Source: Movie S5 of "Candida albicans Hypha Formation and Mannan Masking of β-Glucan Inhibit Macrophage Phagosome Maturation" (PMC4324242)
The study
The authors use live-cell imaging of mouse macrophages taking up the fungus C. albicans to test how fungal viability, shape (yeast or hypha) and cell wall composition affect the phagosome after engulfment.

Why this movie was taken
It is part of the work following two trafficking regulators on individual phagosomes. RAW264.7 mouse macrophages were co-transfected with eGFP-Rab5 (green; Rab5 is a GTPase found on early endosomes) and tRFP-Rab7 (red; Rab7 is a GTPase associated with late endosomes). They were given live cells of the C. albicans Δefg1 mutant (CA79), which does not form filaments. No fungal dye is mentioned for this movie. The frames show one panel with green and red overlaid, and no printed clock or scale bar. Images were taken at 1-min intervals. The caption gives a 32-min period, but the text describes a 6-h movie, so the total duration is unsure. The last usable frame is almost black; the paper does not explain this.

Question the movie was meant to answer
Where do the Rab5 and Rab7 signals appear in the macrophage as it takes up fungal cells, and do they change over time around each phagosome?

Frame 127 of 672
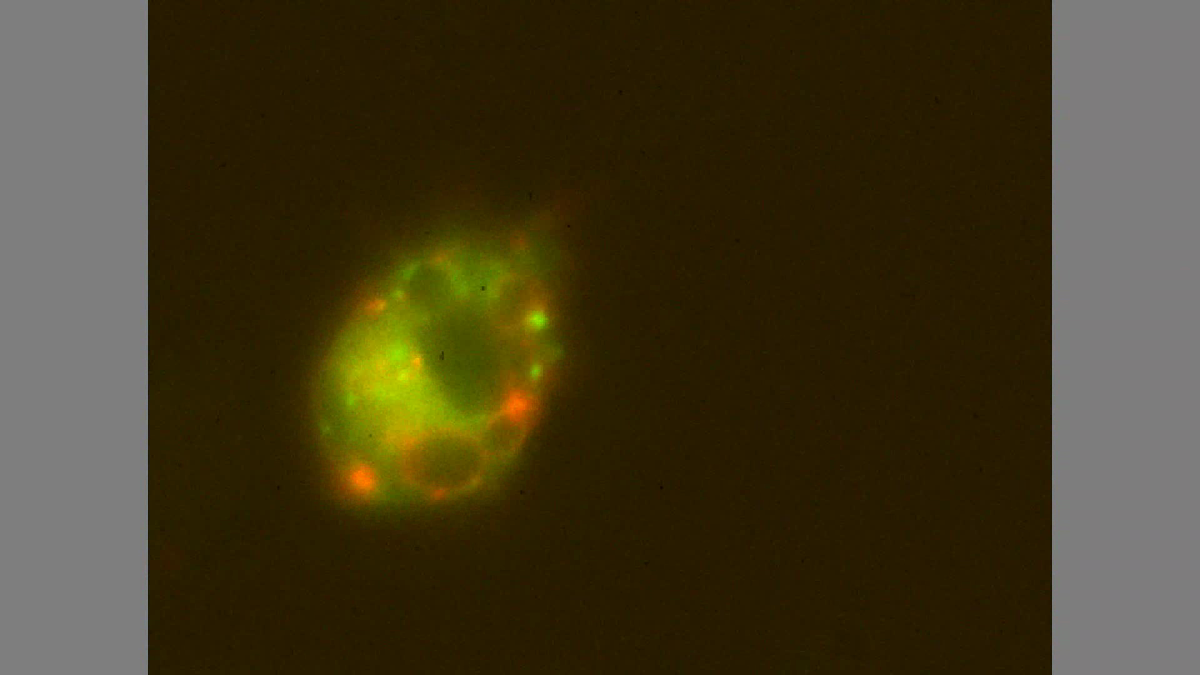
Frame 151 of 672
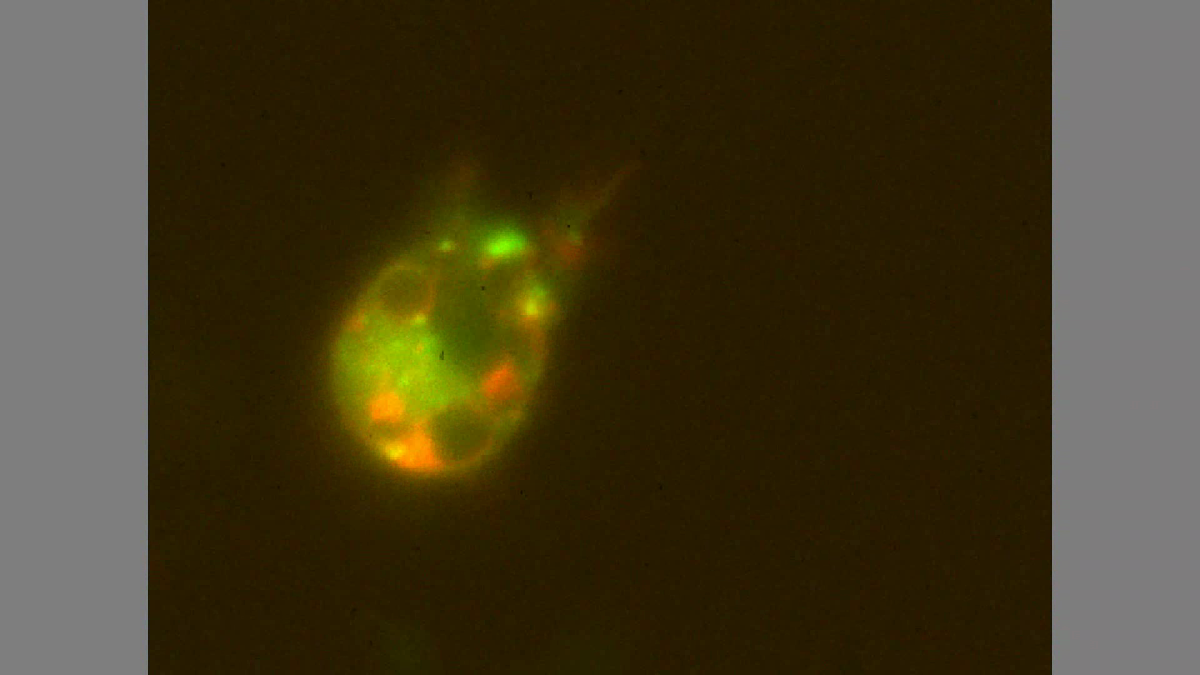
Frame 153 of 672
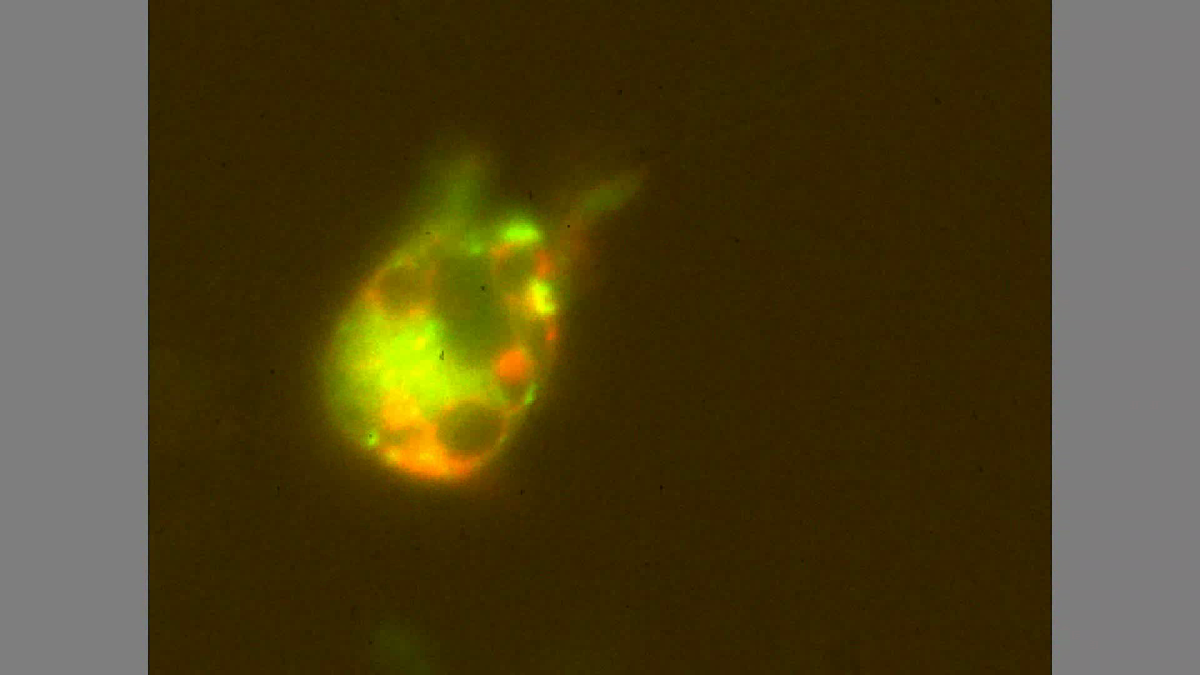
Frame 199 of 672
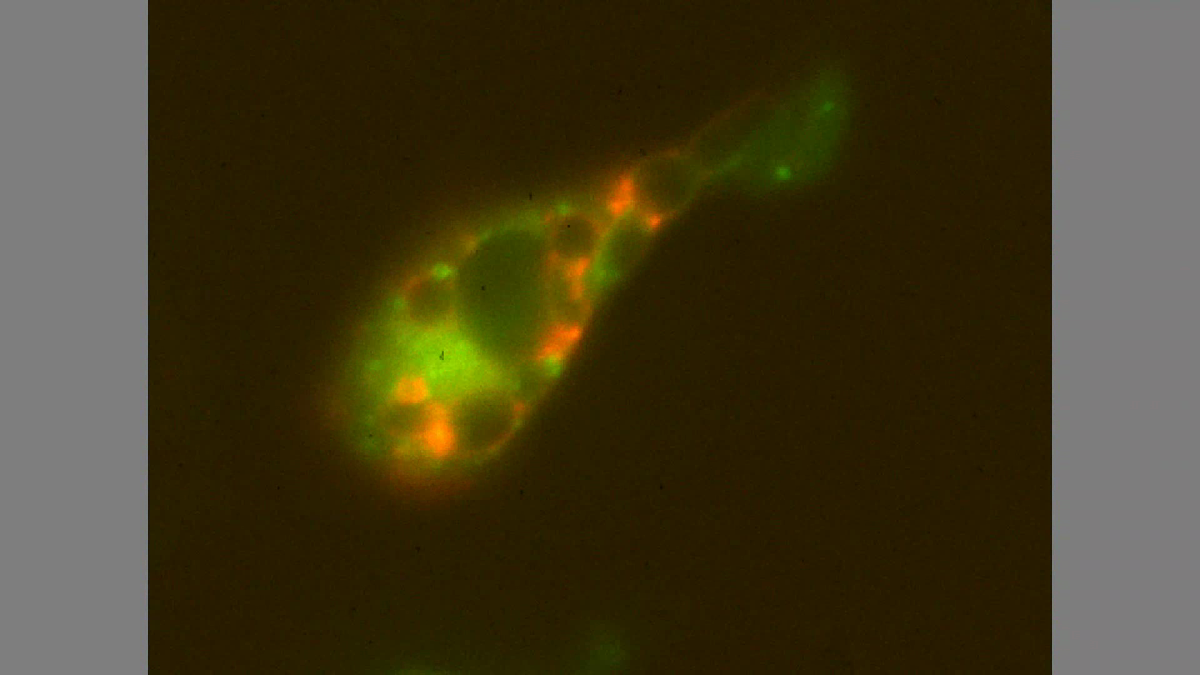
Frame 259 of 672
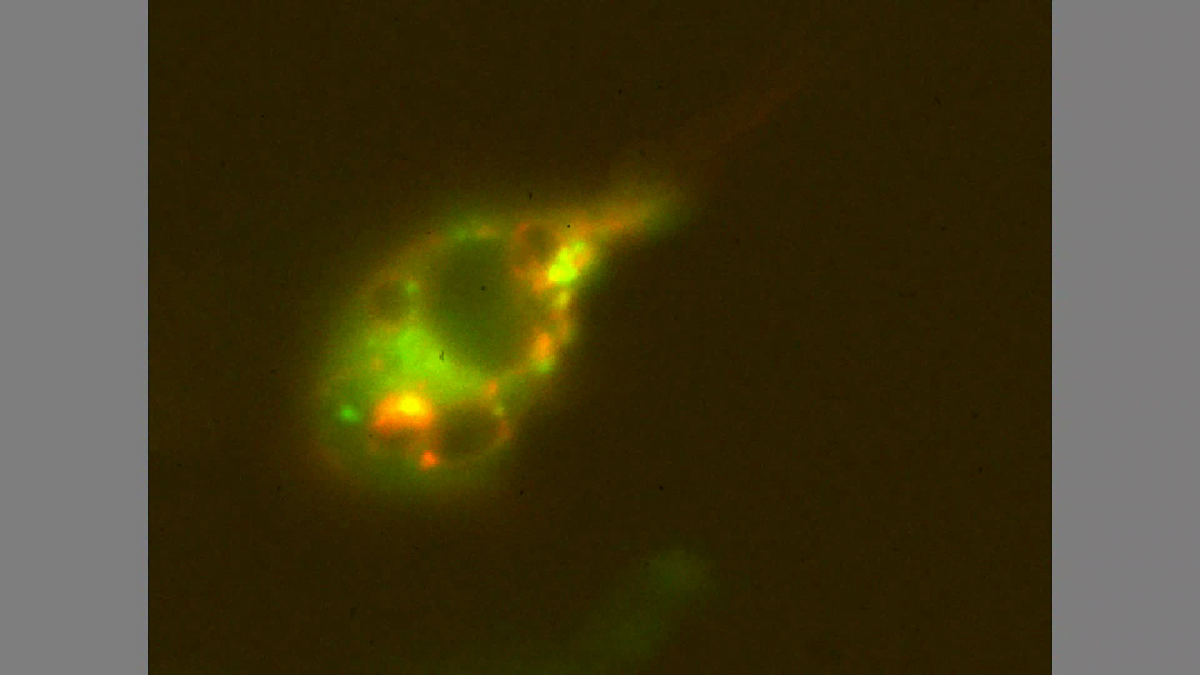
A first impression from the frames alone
Rab5 coats advance outward along a row of joined bodies but leave out of order. The oval and round bodies near the cell are strongly Rab5-coated at 165 while the outermost is fainter. By 179 the elongated outermost body carries the clear outline and the middle one has faded, while the inner oval still has Rab5. Sequential gain fits a membrane zippering along an attached chain. Out-of-order loss is hard to explain with one shared membrane and one clock, and suggests that each cell of a chain gets its own maturation domain or its own phagosome. The yeasts are unlabelled, so chain identity is inferred from shape.

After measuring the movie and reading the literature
Early-compartment coat sweeps along a swallowed yeast chain
As one macrophage swallowed one chain of three yeast cells, a marker of early compartments coated them in order from the near end within about three minutes, but the order in which the marker left could not be settled.

What cannot be settled comes first. Whether the cup was open, whether the three cells shared one membrane and what ended the Rab5 stage need a sealing dye, z-stacks and photobleaching, none of which this file offers. Everything below rests on one chain.

When a phagocyte swallows a chain, the near end is inside while the far end is still out. The first reader saw Rab5 advance along three joined bodies and leave out of order. The advance is real. The order of departure depends on how it is measured.

The bodies are very probably an attached yeast chain. Brightfield panels of Fig 3C,D show an oval, a round and an elongated cell in a row outside this macrophage roughly half an hour earlier. About 2.4 file frames make one minute.

Rab5 arrived from the near end in 1 of 1 chain. At frame 163 the local green ridge was 44 on the oval, 24 on the round and 2 on the elongated body; at 167 it was 28, 27 and 24. At 165 the elongated cell's near part was brighter than its far part, 10.9 against 3.9, as expected of a moving front. The coat looked open at its outer end until 173 and gained a tip peak at 175. One of two pairs elsewhere in the movie also coated near cell first; the other was too blurred.

Departure is unresolved. At one setting the three curves cross a fixed level at 8.1, 7.8 and 7.9 min, which led me to call the loss synchronous. Varying smoothing, background distance, threshold and side undid that. With both sides, round, oval and elongated fell first in 6, 6 and 5 of 17 usable settings. On the upper flank the round body fell first in 10 of 12, as the reader said; on the lower flank the oval fell first in 17 of 17. The oval is therefore lopsided, through cytoplasmic haze or true local persistence. The round and elongated bodies are steadier, with medians within 0.9 min in all four measures although coated about 1.6 min apart. Against a shared clock, the far cell of the pair lost its ridge first, though it was blurred. Soma green was steady, so bleaching is not the cause.

The paper reports Rab5 then Rab7 on single phagosomes, with 1-3 min of Rab5 for this mutant; I found no account of this uptake. The nearest opened paper shows PI(3)P and Rab7 on unsealed hyphal phagosomes. In Dictyostelium, PI(3)P on budded yeast waits for closure. What remains new is one timed example of Rab5 moving along a chain: a new case of a known kind.

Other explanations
1. Separate domains or phagosomes per cell, out-of-order loss (first reader). FOR: round-first in 10 of 12 upper-flank and 9 of 11 inside-only settings; raw rim; Rab7-bright vesicles at the oval/round junction from about 175; Rab5 back on the oval alone at 221-233. AGAINST: 0 of 17 lower-flank and 6 of 17 two-sided settings. The upper flank faces cytoplasm, so haze may hold the oval up, or Rab5 may really persist on that side. 30%.
2. One shared compartment with synchronous loss. FOR: round and elongated medians within 0.9 min in all measures. AGAINST: all three within 1 min in only 9 of 17 two-sided and 1 of 40 other usable settings. 35%.
3. Local age clock. FOR: half-loss from own peak 3.6/4.9/8.0. AGAINST: strict near-to-far in 4 of 57 settings; peaks affected by near-saturation and display shifts. 20%.
4. Focus change explains the arrival delay. FOR: the elongated body looks faint at 165. AGAINST: edge sharpness per amplitude is 0.100 at 165 and 0.109 at 167, though the sleeve edge may dominate that measure. 15%.
5. Bleaching or display scaling explains the loss. AGAINST: steady soma green. <5%.

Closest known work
Nearest: PMC5897098 (Maxson 2018, passages opened): unsealed C. albicans hyphal phagosomes carry PI(3)P, Rab7 and LAMP1, bounded by an actin cuff. Same: endosomal markers on an open fungal cup. Left as new: Rab5 followed over time along a budding, non-filamentous chain in 1 event.
PMC3022777 (Clarke 2010, passages opened): Dictyostelium cups on budded yeast stop or pass the neck, with PI(3)P only after closure. Same: multi-lobed target. Differs: Rab5 here seems to come before closure, which is untested.
PMC4363425 (Okai 2015, passages opened): Rab5 on Candida phagosomes in <1 min, transient; no along-chain order in passages read.
PMC3694848 (Strijbis 2013, passages opened): cup versus closed Candida phagosomes; no Rab5 sequence in passages read.
PMC3335809 (Rab20, search abstract only): absent from cups, gradual on new phagosomes.
Prashar 2013 (filamentous Legionella) is cited in a check but was not found by search or opened.

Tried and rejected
Synchronous loss of all three, claimed in my first draft: withdrawn after a check. A check part A: coding error (returned the peak index), discarded. 'Coat stops at the neck': withdrawn after a check. Raw rim: includes soma haze on the oval. Rim/inside ratio: plateau 0.8-0.9 of peak. Axial ridge after 177: overlapping cytoplasm. Rab7 order: ridge noisy and vesicle-dominated (oval 5-18, round 7-17, elongated 3-7), no claim. S8 as actin control: necks not resolved.

